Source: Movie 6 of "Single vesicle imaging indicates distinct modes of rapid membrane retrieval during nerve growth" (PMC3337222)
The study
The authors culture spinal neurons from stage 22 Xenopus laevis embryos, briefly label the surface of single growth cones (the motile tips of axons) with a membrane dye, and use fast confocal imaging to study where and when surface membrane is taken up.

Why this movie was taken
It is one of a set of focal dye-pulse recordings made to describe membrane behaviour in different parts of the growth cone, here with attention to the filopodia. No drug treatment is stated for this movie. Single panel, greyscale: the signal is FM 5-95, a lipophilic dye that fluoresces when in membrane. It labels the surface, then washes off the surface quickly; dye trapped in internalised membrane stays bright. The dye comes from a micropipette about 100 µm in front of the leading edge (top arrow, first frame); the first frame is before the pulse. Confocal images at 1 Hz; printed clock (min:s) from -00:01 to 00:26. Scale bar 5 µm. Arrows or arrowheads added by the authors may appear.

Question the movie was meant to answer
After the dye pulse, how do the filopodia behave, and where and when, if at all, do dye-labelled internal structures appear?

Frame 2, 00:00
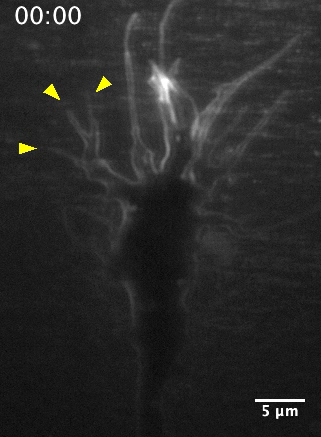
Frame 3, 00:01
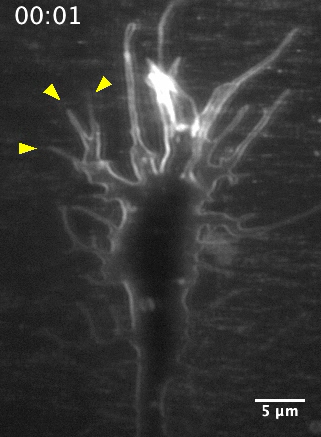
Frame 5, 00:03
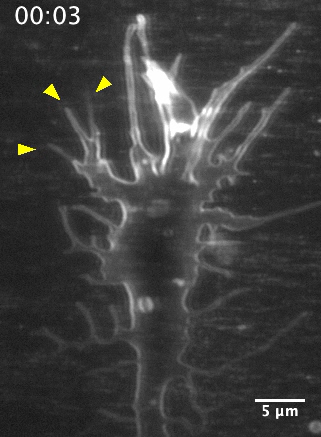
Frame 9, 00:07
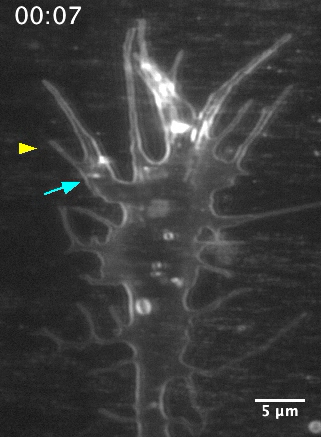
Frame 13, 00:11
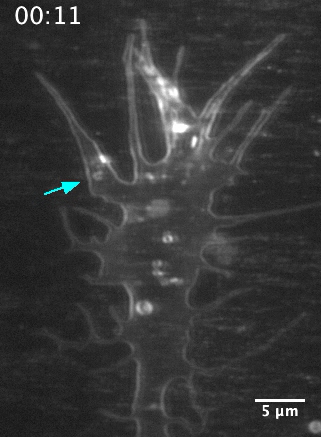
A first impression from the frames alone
Finger-like clefts between frontal filopodial roots appear to close, leaving spots and a small ring behind a smooth margin. Seen: in frames 3-6 separate root outlines and short folds run into the front of the growth cone. By frame 8 one continuous U-shaped margin has replaced them, with spots and a small ring-like profile just behind it. This differs from the flank site because no whole shafts pair here. Inference: a veil may bridge the clefts' mouths and seal former surface into compartments within one or two seconds, so cleft closure could be a second route of bulk retrieval. A focal-plane change or veil spreading over still-open folds could look similar.

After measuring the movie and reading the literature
Cleft between filopodial roots closes; sealing is untested
At the front of one frog nerve growth cone a narrow notch between two protrusions closes within about two seconds and its walls break up behind a new smooth edge, but much of the dye there soon fades, the brightest spot nearby was present before closure, and the paper already describes this kind of event.

What cannot be settled comes first. Whether this cleft sealed off from the bath needs a fluid marker or a z-stack, and neither exists here. What follows concerns one cleft in one growth cone.

The shape change is real. In frames 3-6 a dark bay between the long frontal filopodium and the bright tuft narrows into a cleft with two bright walls 0.8 µm apart, running about 1.7 µm into the cell. The sides of its mouth meet around frames 5-6. By frame 7 a U-shaped edge lies over a hairpin, and in frame 8 the edge stands clear of two short profiles. Drift is at most 0.2 px and nearby edges keep their width through frames 6-9, so the whole field did not change focus.

What is left behind needs correcting. The brightest spot is already beside the cleft in frame 3 and drifts rearward, although a step at frames 11-12 allows a merge. The small ring lasts only through frames 7-8. Between frames 7 and 9 the remnants lose 36-62% of their signal depending on wall and measure, against 16-28% for three surface edges. Afterwards they fade only modestly more slowly than the surface (48% against 65%). A dim spot stays in place, but clearly exceeds every background window only in frames 8, 9, 12 and 13. The closure may have kept a little membrane; trapping of the bulk of the wall is not supported in this plane.

The same sequence occurs in Additional file 8: folds meet, a hairpin and small ring form, and spots remain behind a U-shaped edge. Its remnant falls 27% while the adjacent margin falls from 56 to 13, but a nearby filopodium, which holds a labelled tubule, fades 32%. Additional file 9 shows the shape change without dye. That makes 2 of 5 opened movies, both at sites picked by the authors. Movies 2 and 13 gave no clear case in sampled frames, and the cytochalasin movie is not matched.

The paper already names this mode: lamellipodial contacts near filopodial bases, in 60% of growth cones, counted apart from filopodial pairing. Figure 5A uses this movie but enlarges only the left flank, so the frontal site is an unmarked instance. The 'second route' is the authors' own category. Ruffle collision in macrophages is a parallel. The faster loss of dye is the only lead left, and loss from the plane explains it equally well.

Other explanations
1. The fold flattens or slides out of the plane and stays part of the open surface while a veil fills in: about 20% as the whole account, and likely for part of the signal. For: 36-62% loss in 2 s, single plane. Against: hairpin and margin look separate in frame 8. 2. Field-wide refocus or stage motion: about 2%; widths and registration stable in frames 6-9. 3. A pre-existing vacuole, tubule or vesicle passing behind the margin: applies to the bright left spot (present by frame 3), not to walls seen joined to the margin before closure; about 3%. 4. A dorsal ridge breaking into vesicles, as in Figure 2: plausible for the right-hand paired lines, less so for a cleft that opens into the dark bath.

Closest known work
PMC3337222 (source, opened): same cell type, dye, kind of site and sequence in Figure 6A / Additional file 8. Left as new: only that this unmarked site in Movie 6 is another instance, with fast early loss of dye. PMC8355319 (opened passages): most macrophage macropinosomes form by collision of adjacent ruffles, and an inhibitor-treated attempt failed to form one; differs in cell type and 3D data. PMC10565356 (not opened, search result only): netrin-1/UNC5 macropinocytosis and repulsion. Searches gave nothing closer.

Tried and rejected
Rejected: drift, field-wide refocus and repeated frames in frames 6-9; the bright spot as a product of closure; plain washout as the only cause of remnant fading. Weakened on re-test: my first claim of a clearly retained dim spot and a 61% loss; splitting the two walls gave 36-62%, and the null windows overlap the dim spot in many frames. Also weakened: Additional file 8 as a clean positive for retention, as one of its two surface controls fades as fast as the remnant. The cytochalasin movie is not matched in geometry.

